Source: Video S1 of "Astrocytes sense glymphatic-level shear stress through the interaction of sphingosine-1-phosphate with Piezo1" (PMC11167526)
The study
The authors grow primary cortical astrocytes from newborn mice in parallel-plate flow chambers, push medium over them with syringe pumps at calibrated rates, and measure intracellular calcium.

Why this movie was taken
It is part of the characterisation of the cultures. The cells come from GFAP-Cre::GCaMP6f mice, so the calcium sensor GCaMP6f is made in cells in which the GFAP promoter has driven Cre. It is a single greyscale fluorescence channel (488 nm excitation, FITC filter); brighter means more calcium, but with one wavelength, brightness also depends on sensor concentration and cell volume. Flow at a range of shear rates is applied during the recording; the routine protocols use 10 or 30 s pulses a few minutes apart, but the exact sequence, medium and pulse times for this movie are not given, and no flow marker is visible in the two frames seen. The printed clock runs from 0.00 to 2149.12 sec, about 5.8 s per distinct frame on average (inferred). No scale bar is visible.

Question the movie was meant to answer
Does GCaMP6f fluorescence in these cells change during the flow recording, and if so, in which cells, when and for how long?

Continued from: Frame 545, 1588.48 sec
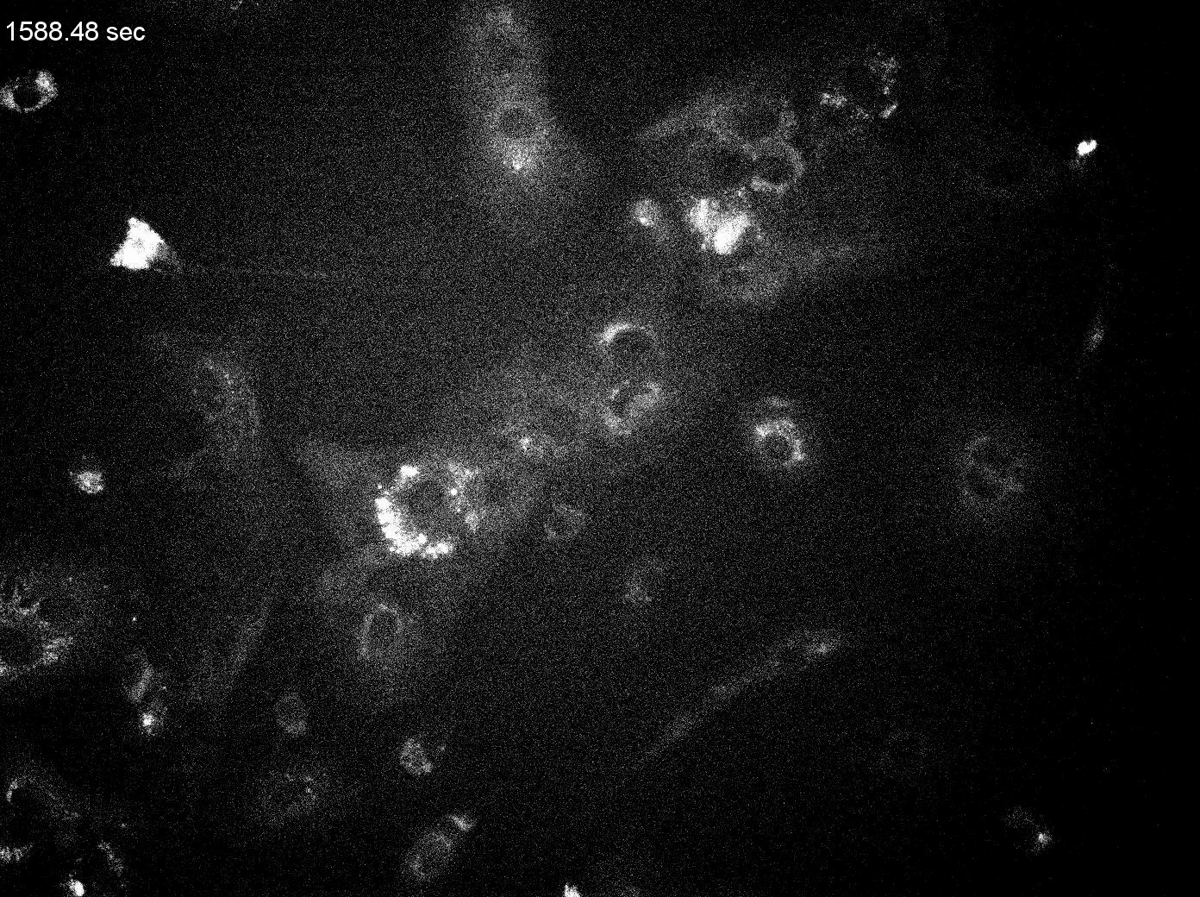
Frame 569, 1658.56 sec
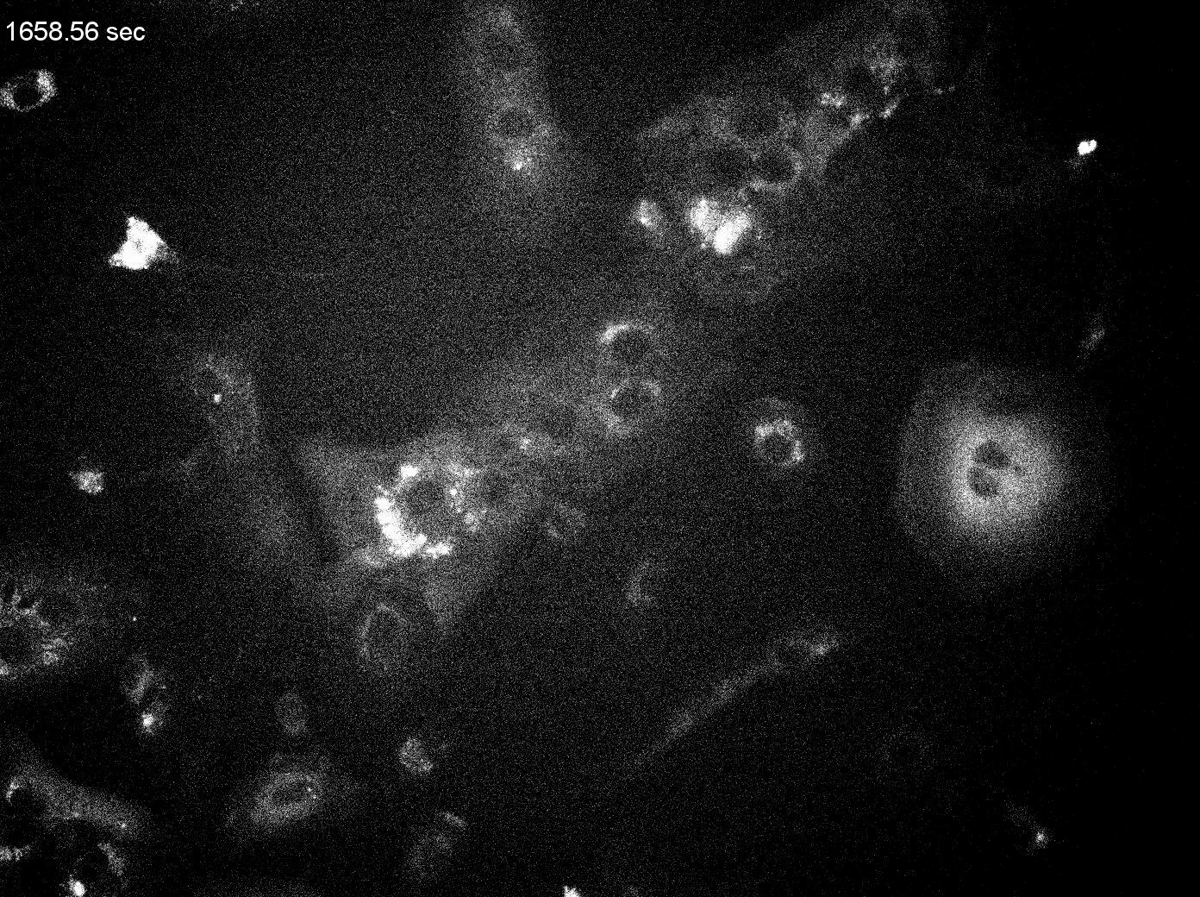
The astrocytes appear to be starting a seventh shared calcium rise, though so far it is patchy and slow. The medium brightens only faintly from about 1641 s and focus hardly moves, which would fit the gentlest flow pulse yet. The long curved cell rises from 1635 s, peaks near 1647 s and is already fading, so it either responds first or fired spontaneously. Not until 1653–1659 s do other cells follow, a longer delay than in earlier rises: the polygonal cell fills in under 12 s, parts of the upper cluster, the oval cell and an elongated neighbour at lower left brighten, and the central cluster does so weakly.

The polygonal cell's rise begins faintly on one side at 1653 s and is strongest around its paired nuclei at 1659 s, consistent with release becoming regenerative, or simply with thicker cytoplasm there. In the upper cluster, the far end rises first at 1647 s and the flank nearer the cluster's centre follows, so any relay does not always run outward.

Most cells, including the waisted and isolated granule-ringed cells, are still largely unfilled. Before the rise, the small cell below the polygonal cell fires alone at 1612 s.

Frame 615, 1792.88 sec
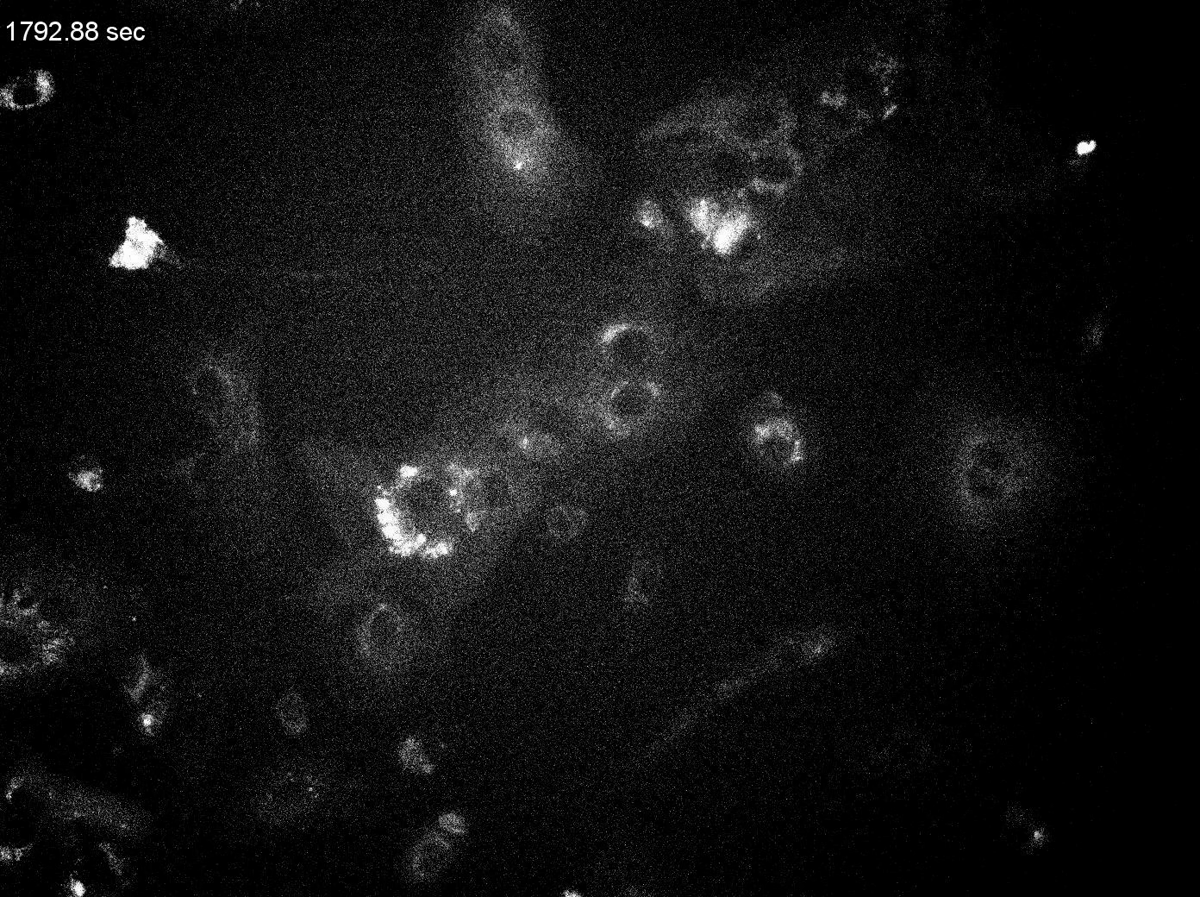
The astrocytes' patchy start does become a seventh culture-wide calcium rise, the weakest so far at roughly a quarter of the first, which they then clear. By 1664 s GCaMP6f fills the waisted and isolated granule-ringed cells, the latter among the early responders this time; by 1670–1682 s it brightens both clusters, the cell bridging them, the lower-left cells and the small cell below the polygonal cell. Recruitment of separated cells again favours a shared stimulus, and its weakness, slow onset and slight medium change together suggest shear near threshold for many cells.

By 1705 s the bridging cell is nearly dark and the waisted cell has fallen sharply. The isolated cell is still bright at 1705 s and fades over the next 60 s or so, while the central cluster sinks gradually. The strip beside the upper cluster's granule-packed cell stays raised to about 1757 s, consistent with prolonged local release. A cell at the left edge flashes at 1694 s. The spiky body over the polygonal cell's nuclei gives no train, as if too little IP3 remained.

At 1793 s the medium dims by about a quarter for one frame and focus sharpens, perhaps a brief handling or pump change. No cell rises clearly with it.

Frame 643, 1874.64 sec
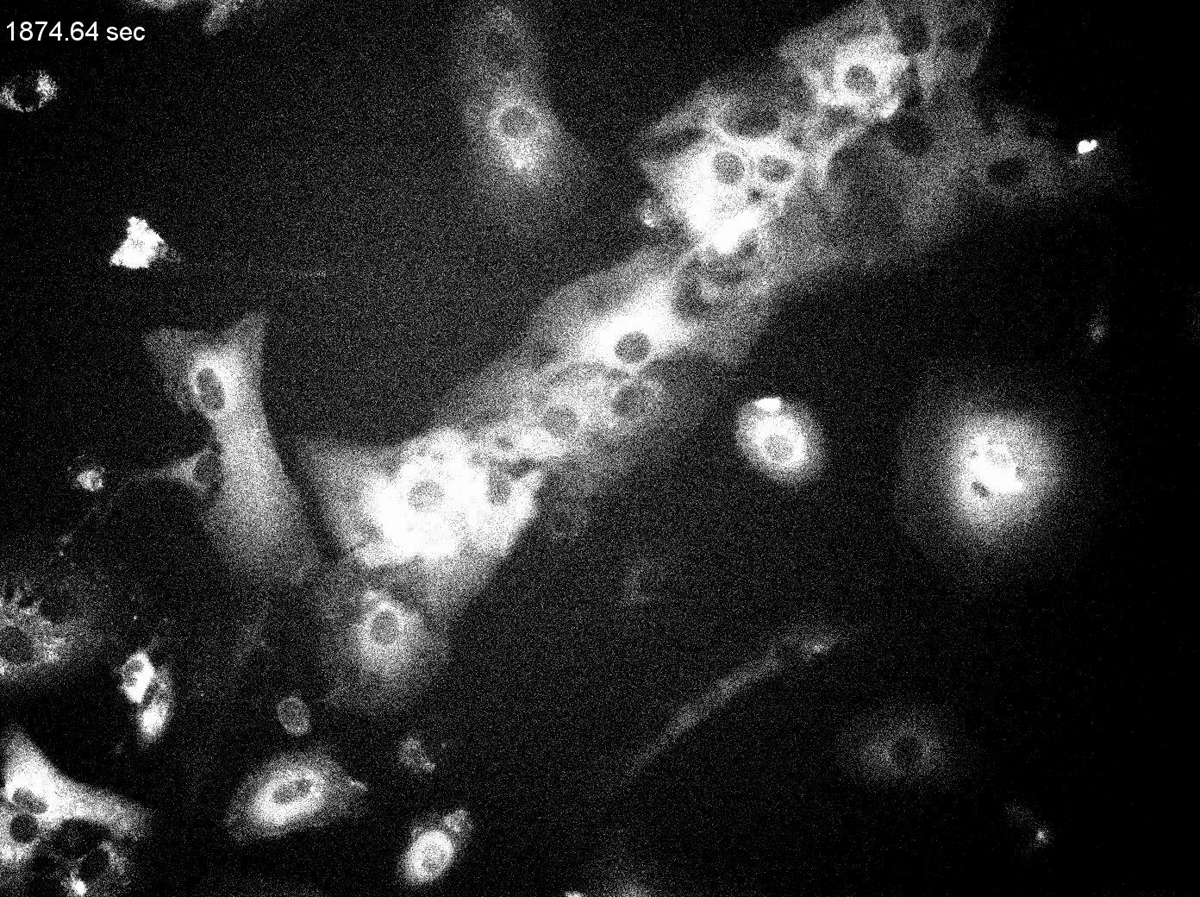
The astrocytes mount an eighth culture-wide calcium rise, about 200 s after the seventh, and it is strong again, more than twice the seventh. The medium steps up and focus blurs clearly at 1840 s, so a larger flow pulse has probably been delivered. Recovery of the response shows that the decline over earlier rises was not simply exhaustion, bleaching or lasting desensitisation.

At 1840 s, in the frame of the medium step, GCaMP6f floods the central cluster's granule-packed cell and brightens the long curved cell and parts of the upper cluster. By 1845 s the polygonal, waisted and bridging cells are bright although gaps separate them. The granule-packed cell meanwhile falls back and refills by 1851 s, and the curved cell dips and peaks again at 1857 s. Such two-phase responses would fit fast influx followed by slower IP3-driven release or ATP. The isolated granule-ringed cell fills by 1851 s.

Beforehand the small cell below the polygonal cell and the strip in the upper cluster flash at 1828 s. The bridging cell is still bright some 30 s after filling, so its fast clearance is not fixed. As the polygonal cell's outer cytoplasm dims, a bright patch hides its paired nuclei, probably the spiky body that has flashed there before.

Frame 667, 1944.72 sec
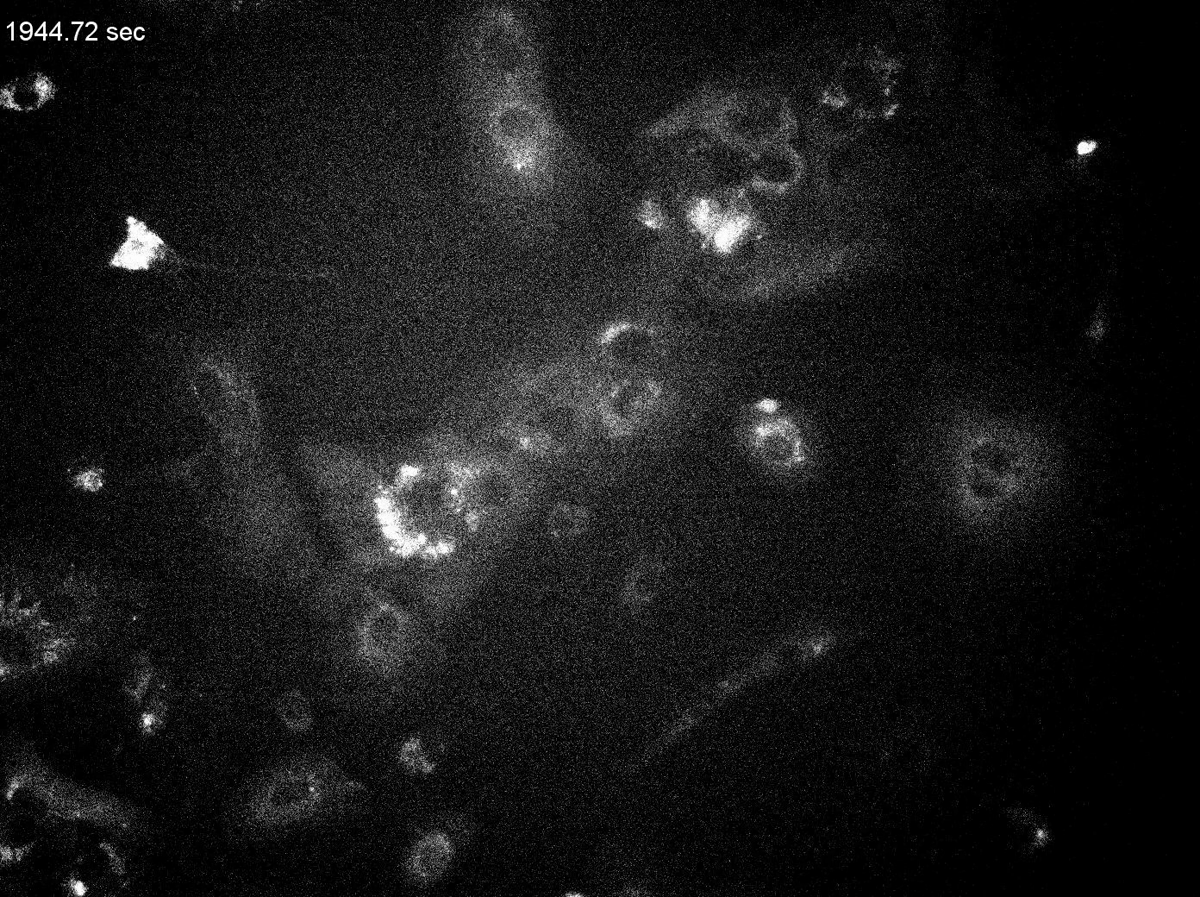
The astrocytes clear their eighth calcium load, while the spiky body over the polygonal cell's nuclei fires again. GCaMP6f has already dropped in the bridging cell by 1886 s, and the waisted cell is mostly down by 1898 s. The central cluster and isolated granule-ringed cell hold longer, falling mainly between 1886 and 1909 s before a slower drift toward baseline. SERCA and plasma-membrane pumps have probably overtaken release and influx, at rates set by how long IP3 and open channels persist in each cell.

The polygonal cell's signal spreads more evenly at 1886 s and its paired nuclei reappear. At 1898 s the intense spiky patch covers them again, is gone by 1909 s, and flashes once more at 1939 s. It switches on and off within seconds while the polygonal cytoplasm keeps falling smoothly, so its calcium is controlled separately, as in a small overlying cell or a confined ER domain. Another small spiky cell in the lower-left group flashes near 1880 s. The train returns now that the shared rise is strong again.

The strip below the upper cluster's granule-packed cell fades last, again suggesting prolonged local release or slow clearance.

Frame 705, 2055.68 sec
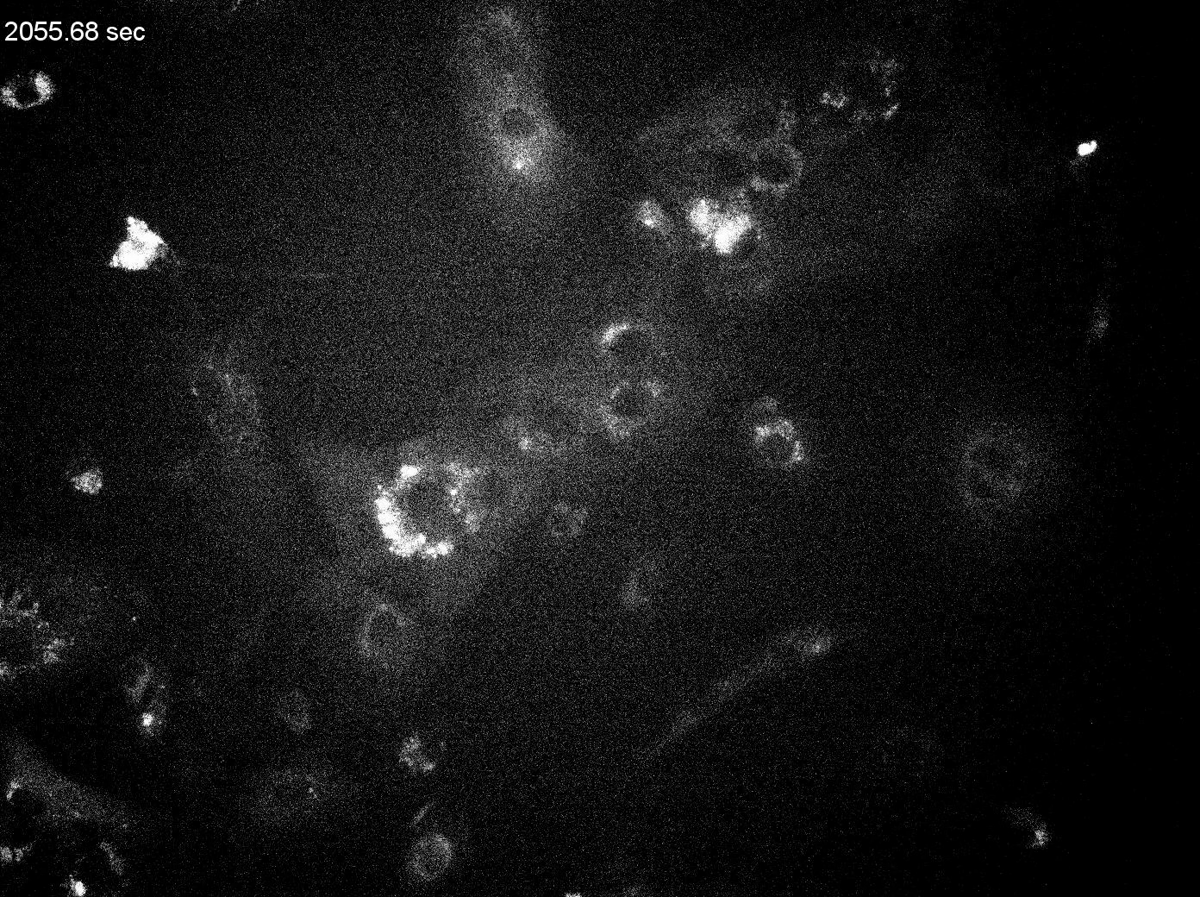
The astrocytes are between shared rises, with cytosolic calcium drifting down while small local releases continue. GCaMP6f fades slowly in the flat cells, including the strip below the upper cluster's granule-packed cell and the oval cell at lower left, both now near background. Pumps are probably finishing clearance, with some bleaching possible.

At 1968 s the medium dims by about a quarter and focus sharpens, recovering by 1991 s, perhaps a pause or change at the pump. Small scattered rises follow at 1991–2003 s, at the edge of the central cluster's granule-packed cell, around one nucleus between the clusters and along the long curved cell, but they are weak and I would not tie them to it.

The neighbour of the granule-packed cell brightens slightly on its lower flank at 1962 s, then flashes strongly there at 2021 s and is back down by 2038 s. None of these events visibly spreads, so they are probably spontaneous, IP3-driven ER releases, or local influx, confined by pumps and buffers.

About 210 s after the eighth rise began, no ninth is visible, and neither is the medium step or focus jump that marked the earlier ones. No pulse having been delivered is therefore likelier than a failure to respond.

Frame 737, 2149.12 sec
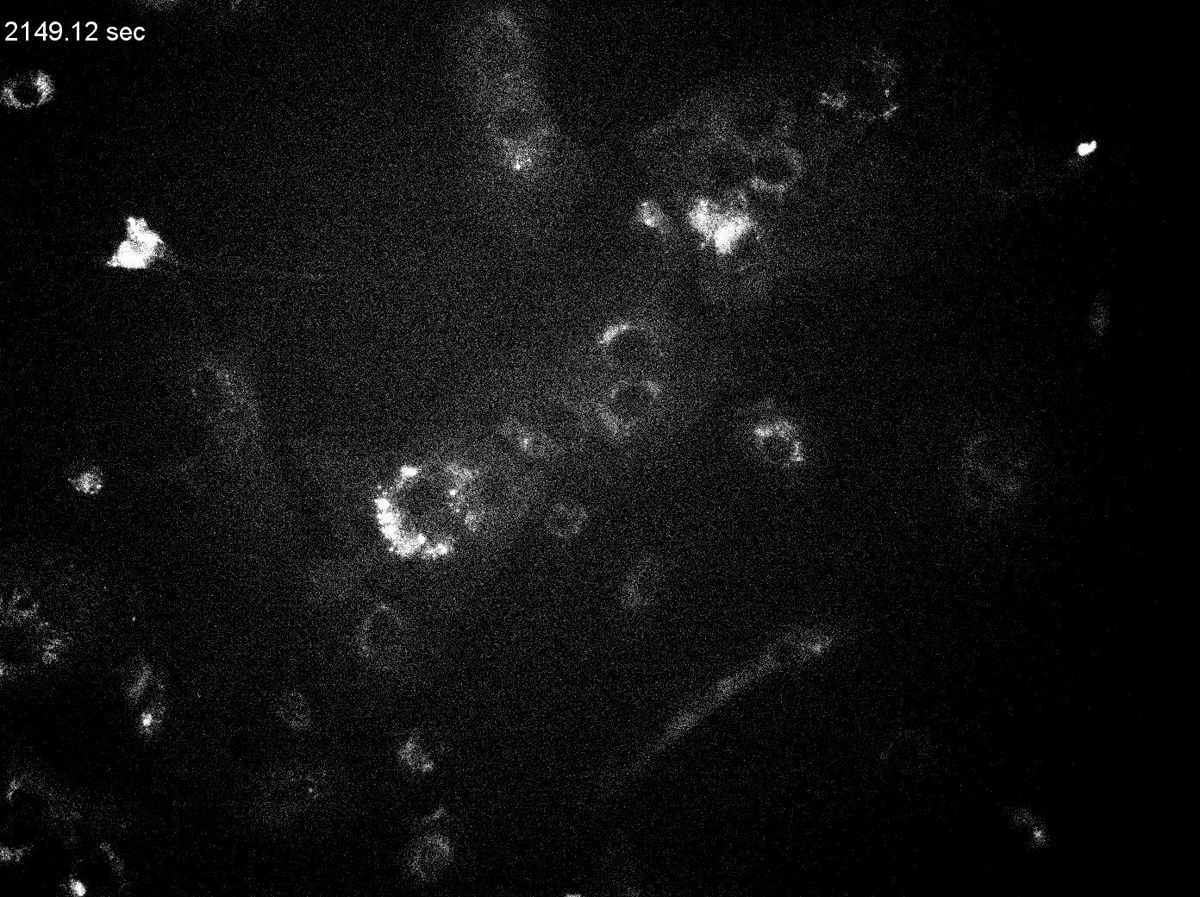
The astrocytes stay quiet as a population to the end of the recording, with only scattered calcium events. The eighth shared rise began about 300 s ago, well beyond the earlier spacing of about 200 s, so the ninth is absent rather than late.

A strip below the upper cluster flashes at 2085–2091 s, and the neighbour of the central cluster's granule-packed cell flashes on its lower flank at 2091 s, as at 2021 s, largely faded by 2102 s. The waisted cell then brightens modestly at 2102 s and the isolated granule-ringed cell at 2108 s, and the long curved cell rises along its length by 2137 s and is already falling now. Such staggered events suggest spontaneous ER release or local influx, the repeated flank site resembling a release hotspot.

These cells therefore still have working sensor and usable calcium sources. No medium step or focus jump occurs; instead the medium fades steadily by more than a quarter from about 2045 s, as still medium did before the first rise. An ended stimulus, probably flow, is thus much likelier than exhausted or desensitised cells. The top-edge cell's slow dimming runs alongside the medium's, so part of it is bleaching rather than clearance.

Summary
These astrocytes keep cytosolic calcium low by pumping it out and into the ER, then raise it in brief episodes, probably through membrane influx and IP3-driven ER release. For the first 409 s they show only scattered events, including repeated rises in one rounded cell (0–47 s). Eight culture-wide GCaMP6f rises follow, starting near 415, 613, 818, 1025, 1232, 1442, 1641–1659 and 1840 s. Cells separated by gaps join within about 5–40 s, so a shared stimulus fits better than one gap-junction wave; released ATP, which carries rises between cultured astrocytes in other work (PMC5640625), may add to it. Most cells fall steeply within 30–60 s, then drift down more slowly. No ninth rise comes by 2149 s, although single cells still fire.

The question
Yes, fluorescence changes clearly, and the movie carries indirect marks of flow. At each rise the cell-free medium brightens at or near onset: about threefold at 415 s, by half at 613 and 818 s, then by less, and more again at 1840 s. Focus jumps in the same frames, clearly in rises one to four and eight. Fresh, unbleached medium arriving under pressure would explain both. At 818 s the medium has already stepped up while few cells have risen. No ninth step occurs, and the medium then fades as it did before the first rise.

The response is also graded. Across the eight rises the population amplitude (100, 69, 64, 56, 53, 38, 27 and 66% of the first) follows the size of the focus jump and of the medium step (rank correlations 0.93 and 0.98). The seventh rise recruits about a third of the first's area and starts some 20 s after the medium begins to change; the eighth recovers, so bleaching or exhaustion alone cannot explain the decline. This suggests descending pulse strengths and then a strong one. In other work, astrocyte calcium peaks grow with the steepness of shear-driven force (PMC5864927). These marks are uncalibrated, haze from bright cells may add to the medium signal, and without pulse times or a no-flow control the shear–response relation is inferred, not proven. Fluid motion cannot be separated from what fresh medium carries. Saturation limits comparison of amplitudes.

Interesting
First, a small spiky body over the polygonal cell's nuclei flashes in trains 45–160 s after most rises (for example 1279, 1296, 1314, 1343 and 1378 s, with widening intervals), but not after the second or seventh. Its sharp, repeatable outline and the near-dark cytoplasm around it suggest a separate small cell, like the spiky one in the lower-left group, more than a perinuclear ER site of the polygonal cell. A membrane label would decide; IP3 uncaging would test whether fading IP3 drives the train.

Second, response order is a poor cell signature. The isolated granule-ringed cell, probably the one that oscillated at the start, is late in some rises but among the first in the second and seventh, and the long curved cell is first in some and last in others. Both sometimes show two phases, as if fast influx preceded slower release or ATP. Apyrase or P2Y blockers, calcium-free medium and faster imaging would separate these.

Third, the polygonal cell's sixth rise, its solo event at 1396–1402 s and the seventh rise begin on the same side, a possible trigger zone; whether that side faces the flow is unknown.

